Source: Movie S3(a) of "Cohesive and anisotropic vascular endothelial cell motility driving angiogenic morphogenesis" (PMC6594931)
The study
The authors embed pieces of mouse thoracic aorta (C57BL/6 background, no transgene mentioned) in collagen gel with VEGF. Endothelial cells form a sheet around the explant, and branches sprout outward from it. The authors track single cells in time-lapse movies and compare their movements with a mathematical model.

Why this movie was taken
It belongs to the sheet removal assay. On day 4 or 5 of culture the explant and its cell sheet were cut away with a scalpel and replaced with fresh collagen gel, leaving branches that no longer receive cells from the sheet. Grey signal is SYTO 16, a live nuclear dye used to label endothelial nuclei. The yellow line marks the original boundary between the sheet and the branches; which side held the sheet is not labelled. Single panel, confocal, 10x objective. The supplement gives 4-6 h after excision, probably the start of filming. The methods give a frame every 3 or 5 min; which applies here is not stated. No clock or scale bar.

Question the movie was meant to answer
How do endothelial cells and their branches behave, relative to the original boundary, once the sheet is gone?

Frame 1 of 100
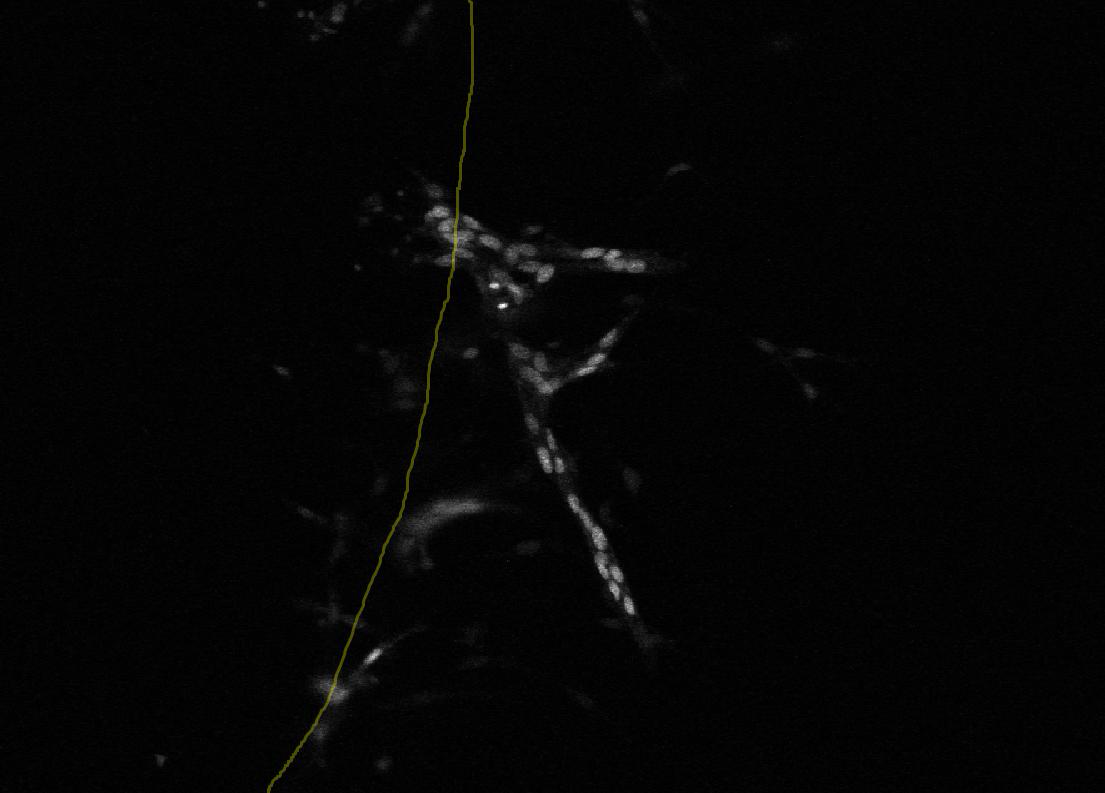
Endothelial cells from mouse aorta have invaded the collagen under VEGF as multicellular branches, and this cut isolates those branches from the sheet that fed them. In sprouting generally, leading cells pull on and degrade matrix while followers move along the same track, and cells move forward, reverse and overtake one another even at the tip (PMC4654812), so sustained lengthening usually needs cells to keep arriving or dividing behind the tip. Removing the sheet asks whether branch cells still advance by themselves, and what they do at the new free rear end facing fresh collagen.

Probably 4-6 h after excision, the branches remain cohesive. SYTO 16 marks nuclei only, so cell outlines and any lumen are unseen. A crowded base straddles the boundary and gives rise to one outward branch; a second, forked branch lies just beyond it, its long arm holding nuclei in single or double file, stretched along the axis as expected of cells confined in a narrow cord. Because the branches extend to one side, the sheet probably lay on the other, where a few nuclei at the base already sit, through early movement or imprecise cutting. Small specks there may be debris from damaged cells. Two compact, intense bodies near the base could be separating chromosomes of a dividing cell or condensed dying nuclei; later frames may decide.

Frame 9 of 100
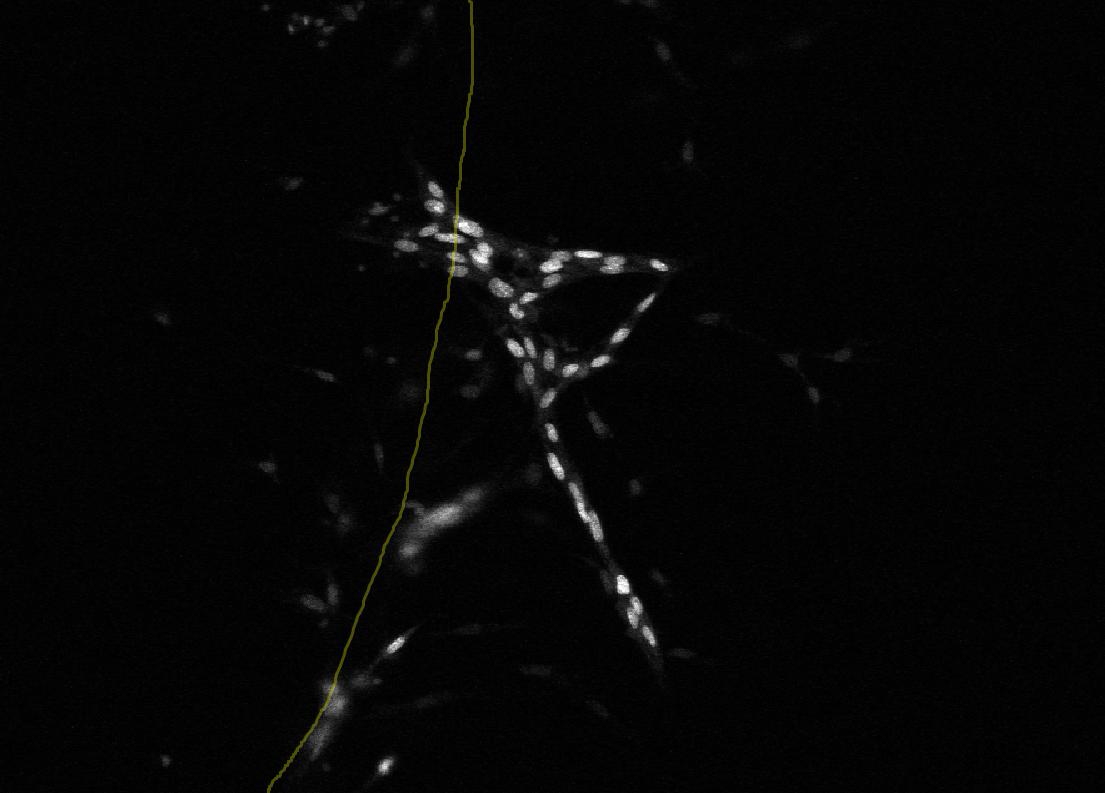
The isolated branches keep moving at both ends: their cells still advance outward, while cells at the cut base move the other way, into fresh collagen. The leading nucleus of the long arm has advanced along the arm's axis, and gaps have opened in the file behind the leading group, as expected if front cells outpace followers. The base's outward branch and the fork's short arm have also extended, and their tips now nearly meet; whether they will join is unclear. At the base, more nuclei lie beyond the boundary, fanning out, which suggests active rearward migration, perhaps into newly freed space.

Nuclei now link the base to the fork, so the two branches I treated as separate probably form one network. Brighter nuclei probably reflect dye uptake or focus, so cell number cannot be judged from brightness. Within the first two or three frames the two condensed bodies move apart and give way to small, less compact nuclei in the strand. That is what separating daughters do, so a cell probably divided inside the network, which can therefore add some cells of its own.

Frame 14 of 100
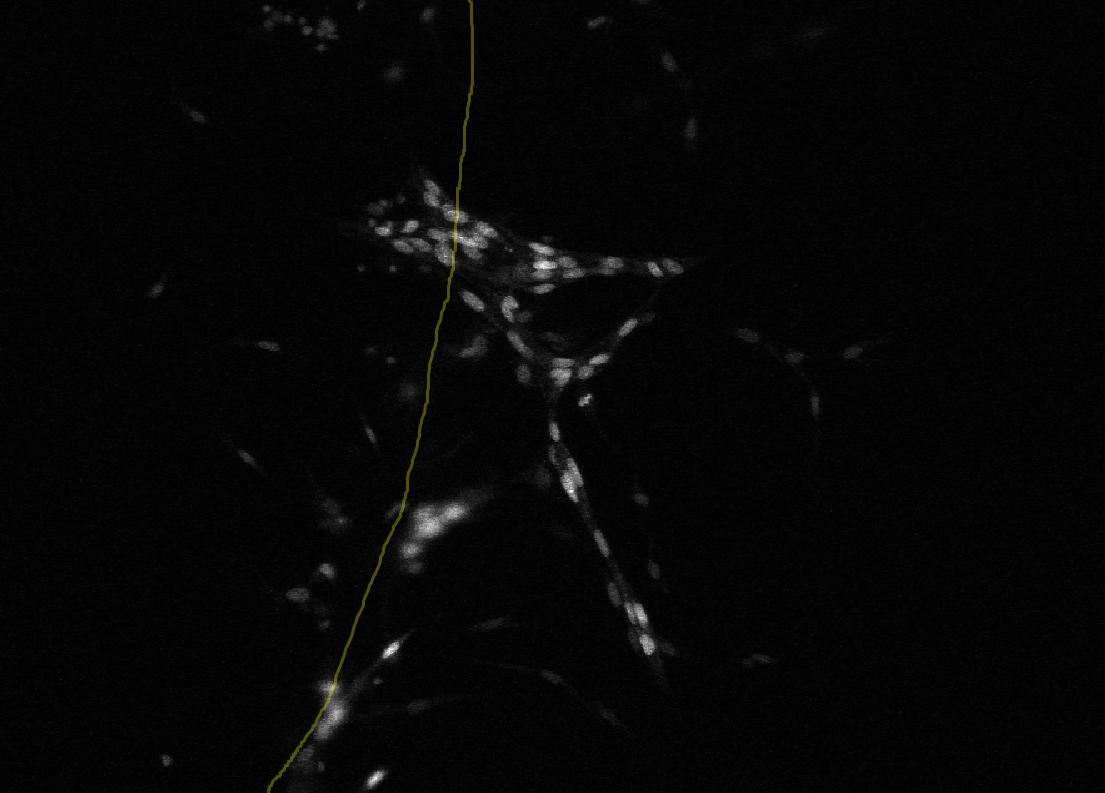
The isolated branch is reshuffling its own cells in both directions and even changes its leader. In the long arm, the bright nucleus behind the leading group does not stop when it catches up: it slides past its neighbours over about four frames and reaches the front, while the former leader barely advances and then drops back beside the others. This is tip overtaking, known from other sprouting endothelium, where cells mix at the tip (PMC4654812); leadership here is a position, not a fixed cell. Farther back, one nucleus slips toward the fork as another passes tipward, so the gaps I ascribed to front cells outpacing followers look more like fluctuating spacing between independently moving cells.

At the cut end, more base nuclei sit beyond the boundary and the foremost have pushed farther into fresh collagen. A cell from the strand below the base also migrates steadily back toward the boundary, so rearward movement extends deeper than the cut edge.

The short arm's leading nucleus has reached the outward branch's tip, and faint staining bridges the corner. The two have probably joined into a loop, though a shared lumen cannot be judged. Beside the fork, a separate cell's nucleus has abruptly become a compact bright bar, as in metaphase; apoptotic condensation is the alternative.

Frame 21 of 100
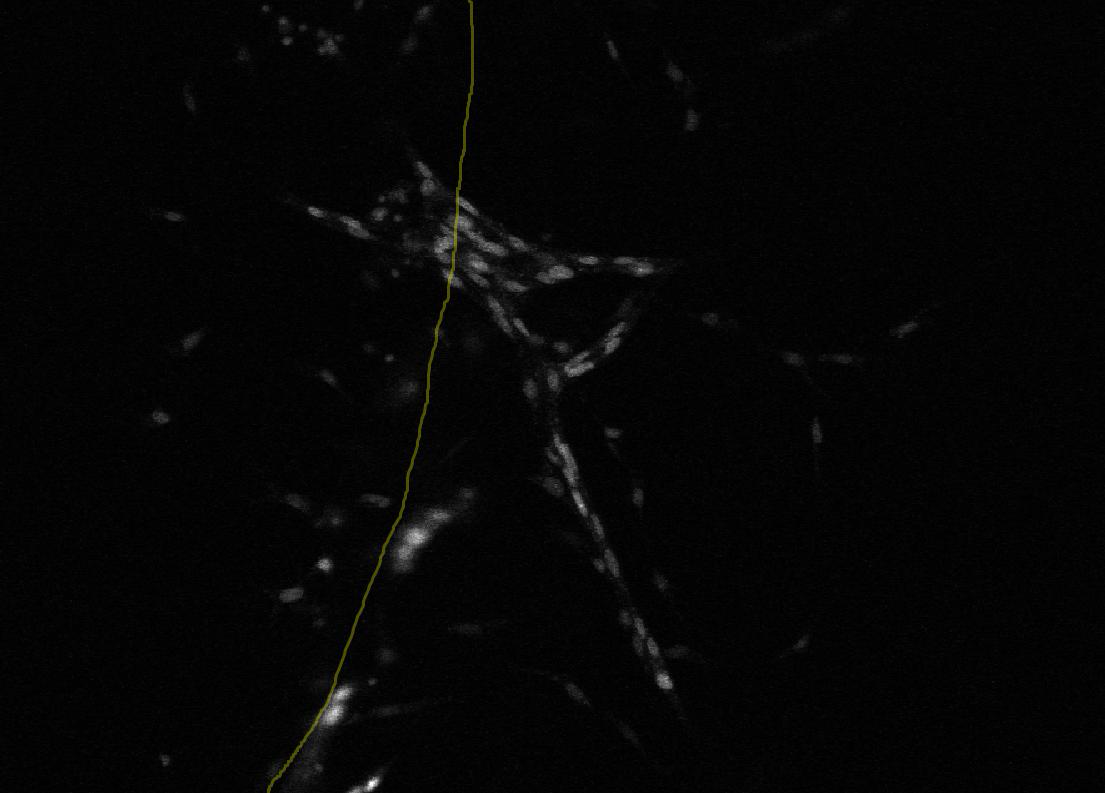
The base is now building a narrow sprout backward into the fresh collagen. Two stretched nuclei lead in single file well beyond the cluster, while others remain crowded at the boundary, and a second, shorter projection points away beside them. The cut end is therefore not just spreading: a few cells have probably polarised as leaders. The strand cell heading back toward the boundary has now merged with the base. Lower down, another nucleus moves back along its own strand to a mass of cells at the boundary.

The long arm's new leader keeps advancing, about two nuclear lengths, so the change of leader did not stop outgrowth. The outward branch's front nuclei instead drift back toward the base. Faint staining still bridges the loop's corner, but no nucleus occupies it, so the join remains tentative.

Two neighbouring cells divide. Beside the fork, the condensed bar is replaced one frame later by two small nuclei on either side of it; one moves up against the cord and the other moves off, which settles on mitosis. Beside the outer part of the long arm, another nucleus condenses, splits into two bodies, and its daughters separate along the arm's flank. Cells at the edge of the branches can thus multiply without the sheet, although whether they are endothelial is unknown.

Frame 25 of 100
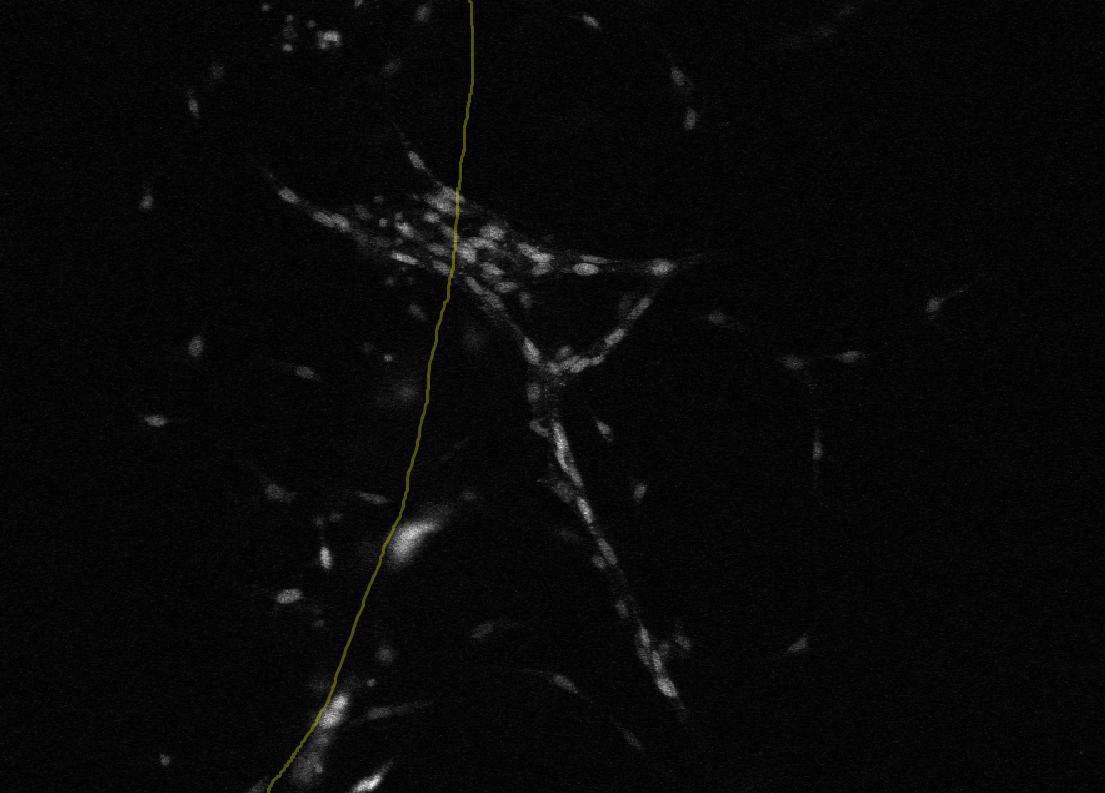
The rearward sprout is now recruiting followers, so it behaves as a growing branch rather than a couple of escaped leaders. Its front two nuclei have moved farther into the fresh collagen, and more nuclei fill the stretch back to the base. One cell crosses the boundary along the base's lower edge and keeps going, while the shorter projection beside it also lengthens.

Cells in the outward branch have reversed again: the two bright front nuclei that had drifted back now advance, and the leader reaches the loop's corner. The short arm's front nucleus climbs to meet it, making the join more convincing, though membrane contact remains unseen. In the strand between base and fork, one nucleus moves toward the base and another toward the fork, opening a gap. Neighbours here evidently choose direction independently, perhaps through local contacts or pulling forces.

The long arm's leader advances only slightly, although sprouting is proceeding at the cut end, so the two ends are not moving in step.

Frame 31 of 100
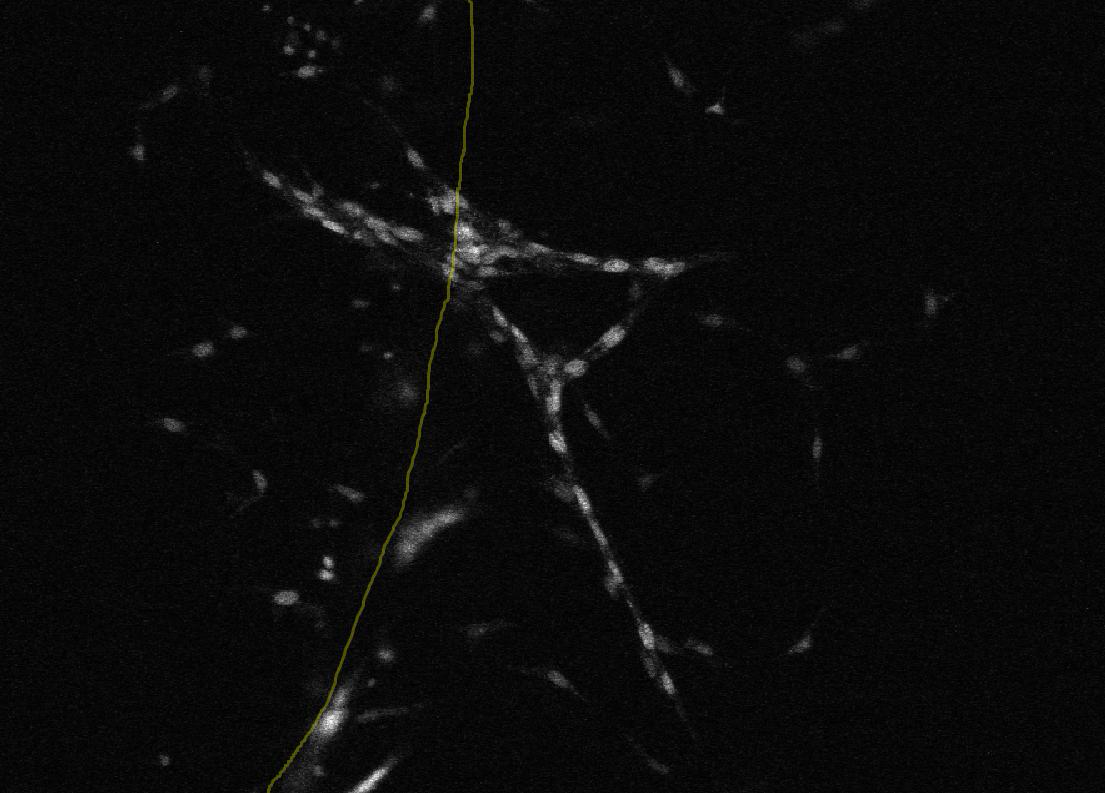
The base is resolving from a loose crowd into cords, as its cells feed the rearward sprout. The sprout's front advances only modestly, but nuclei that were scattered behind it align into a dense, multi-cell file back to the boundary, where others pack into a tight knot. Follower recruitment now outpaces tip advance; cell adhesion and tension on aligned collagen probably help draw the cord together. The shorter projection's lead nucleus barely moves.

In the outward branch, the second nucleus closes on the leader at the loop corner and a faint process reaches farther beyond it, so joining has not ended outgrowth there. The short arm still reaches the corner, supporting the join.

In the long arm, the leader stops and comes up against the nucleus behind it; when the two separate, the broad bright nucleus lies behind and a slimmer one holds the tip. The leader has therefore probably turned back and been replaced. A lone cell that had come alongside the tip from the gel moves off again, still linked to the arm by faint staining; a side contact is possible.

Across the boundary, an isolated nucleus condenses, then splits into two equal compact bodies; division is likely, apoptotic fragmentation possible.

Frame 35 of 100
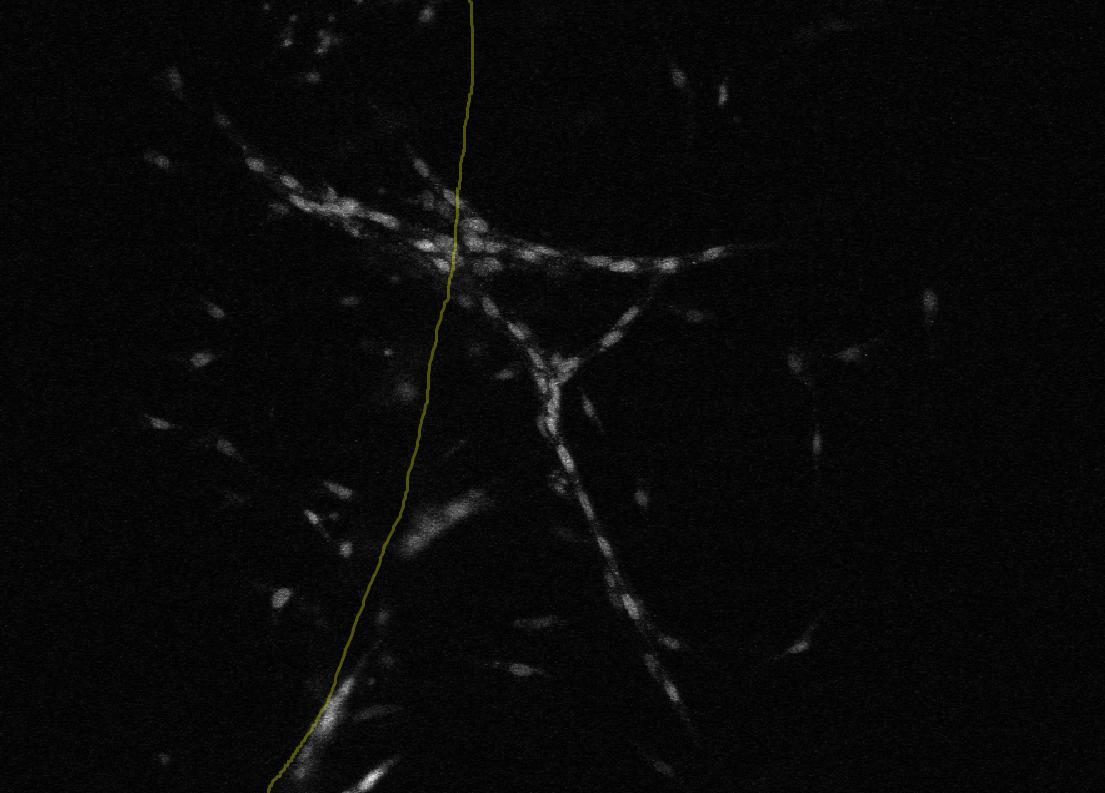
Cells keep leaving the base in both directions. Nuclei from the knot cross the boundary and fill the gap behind the rearward sprout's file, whose front nucleus advances modestly. A separate cell beyond that tip migrates toward it until its nucleus lines up ahead of the file, so part of the apparent extension is probably an outside cell joining. The shorter projection's lead nucleus slips slightly back.

In the outward branch, one of the two nuclei at the loop corner pulls ahead of its neighbour and steadily advances along the faint process. That process was therefore a path of outgrowth, while the thin link to the short arm persists.

In the long arm, the new front nucleus barely moves, while the bright nucleus that probably led before keeps migrating toward the fork and a gap opens between them. A cell can therefore leave the tip and travel back along its own branch. The lone cell beside the tip draws back against the arm, so no side branch has grown there.

The isolated pair of compact bodies separated promptly into two nuclei, joined for a while by a thin strand, and one of them elongates; this favours division over apoptosis.

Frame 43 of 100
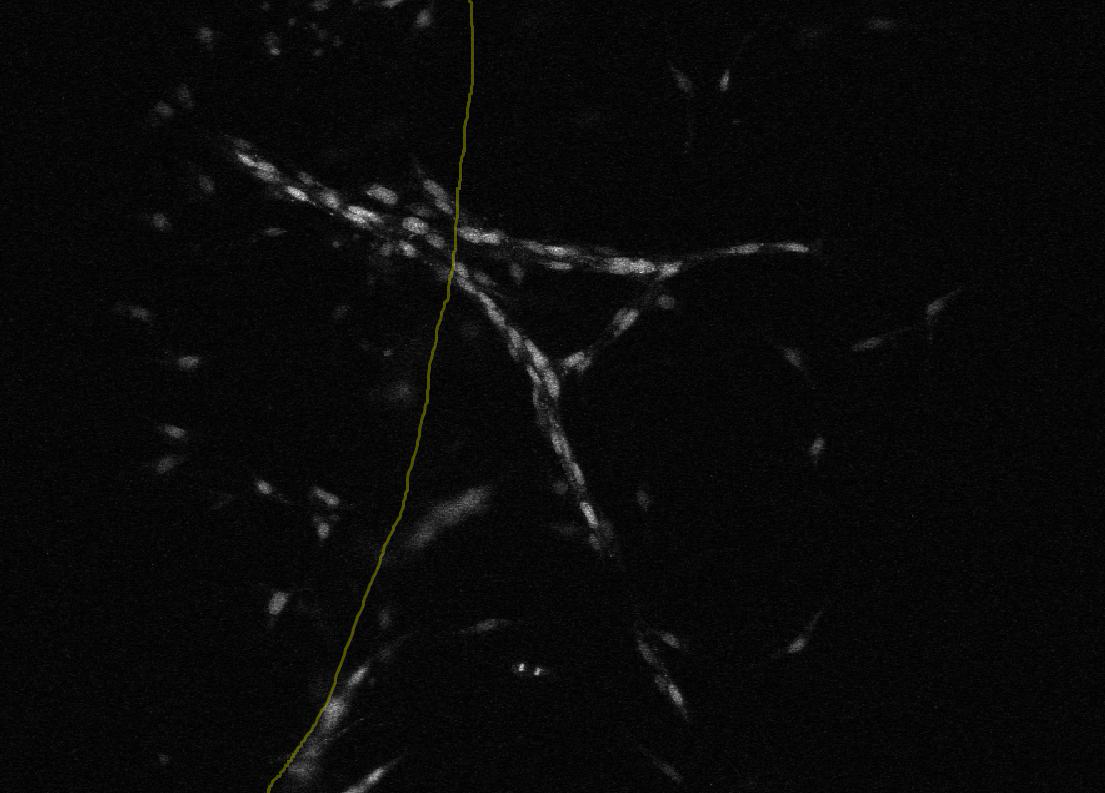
The network is withdrawing cells from one outward branch while another keeps growing. In the long arm, the bright former leader continues steadily toward the fork, with other nuclei moving the same way ahead of it, leaving a nearly empty stretch crossed only by faint staining, while the tip cells stay put. The fork itself hardly moves, so this is mainly cell migration along the arm rather than recoil of the whole branch. Nuclei now fill the strand between fork and base, consistent with a rearward flow; with no sheet to replace departing cells, the arm thins and its tip risks separation.

The outward branch's leader instead advances well past the loop corner, with a second stretched nucleus behind it.

The rearward sprout tightens while lengthening by less than one nuclear length. The cell ahead of its file moves away again, so its joining was temporary. At least two more cells leave the flank of the sprout and its base and migrate alone into the emptied gel, so not every cell entering that side stays in a cord.

A lone cell below the long arm's gap abruptly shows two compact bright bodies, probably separating chromosomes, though apoptosis remains possible.

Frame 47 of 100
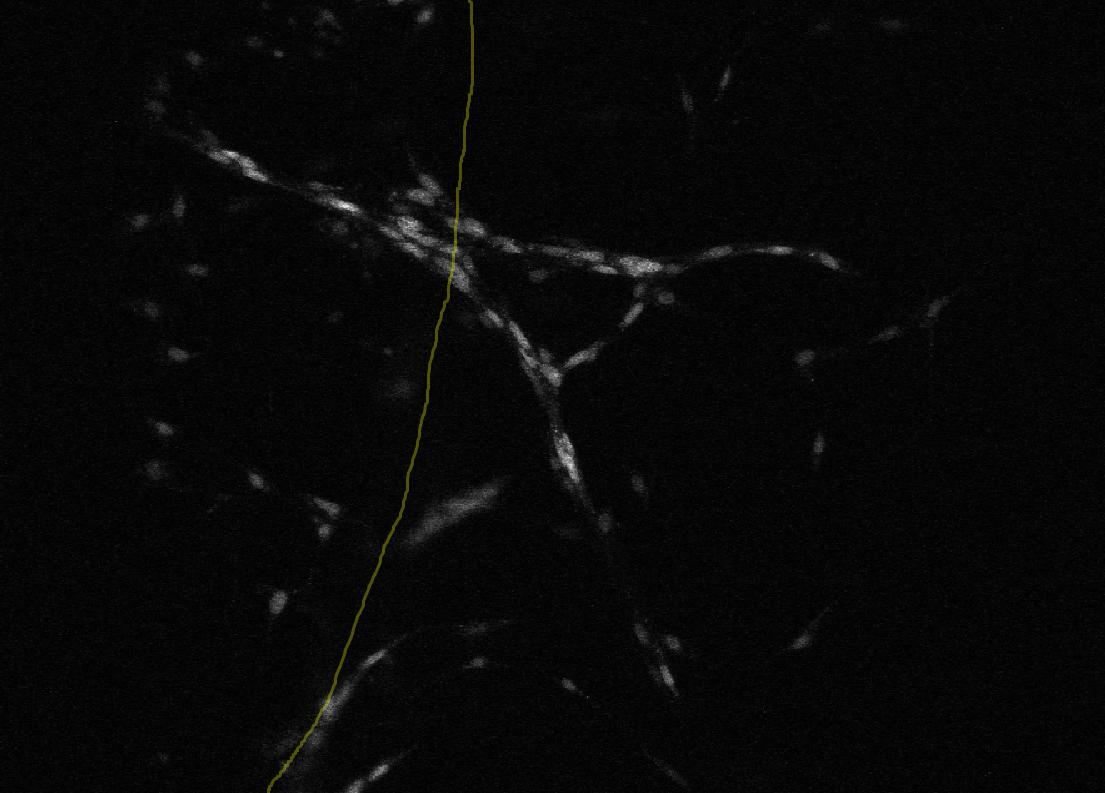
The rearward sprout is lengthening again, after its earlier tightening. Its leading nuclei advance steadily into the fresh collagen while followers lag, so the packed file opens into a front group, a thin link with few nuclei, and the crowded base. Cells stored in the cord probably fuel this extension, which narrows the stalk when recruitment cannot keep pace.

The long arm keeps emptying. Its bright nucleus continues toward the fork, a gap widens between the fork and the cells behind it, and even the tip nucleus slips back slightly, perhaps because pull or guidance from followers is lost. Meanwhile the outward branch's leader edges forward with stretched nuclei in file behind it, and a nucleus now lies at the loop corner, strengthening the join.

The two compact bodies below the arm quickly separated into ordinary elongated nuclei that moved apart in opposite directions. This strongly favours mitosis, so local division adds some cells without the sheet, although these daughters lie outside the branch.

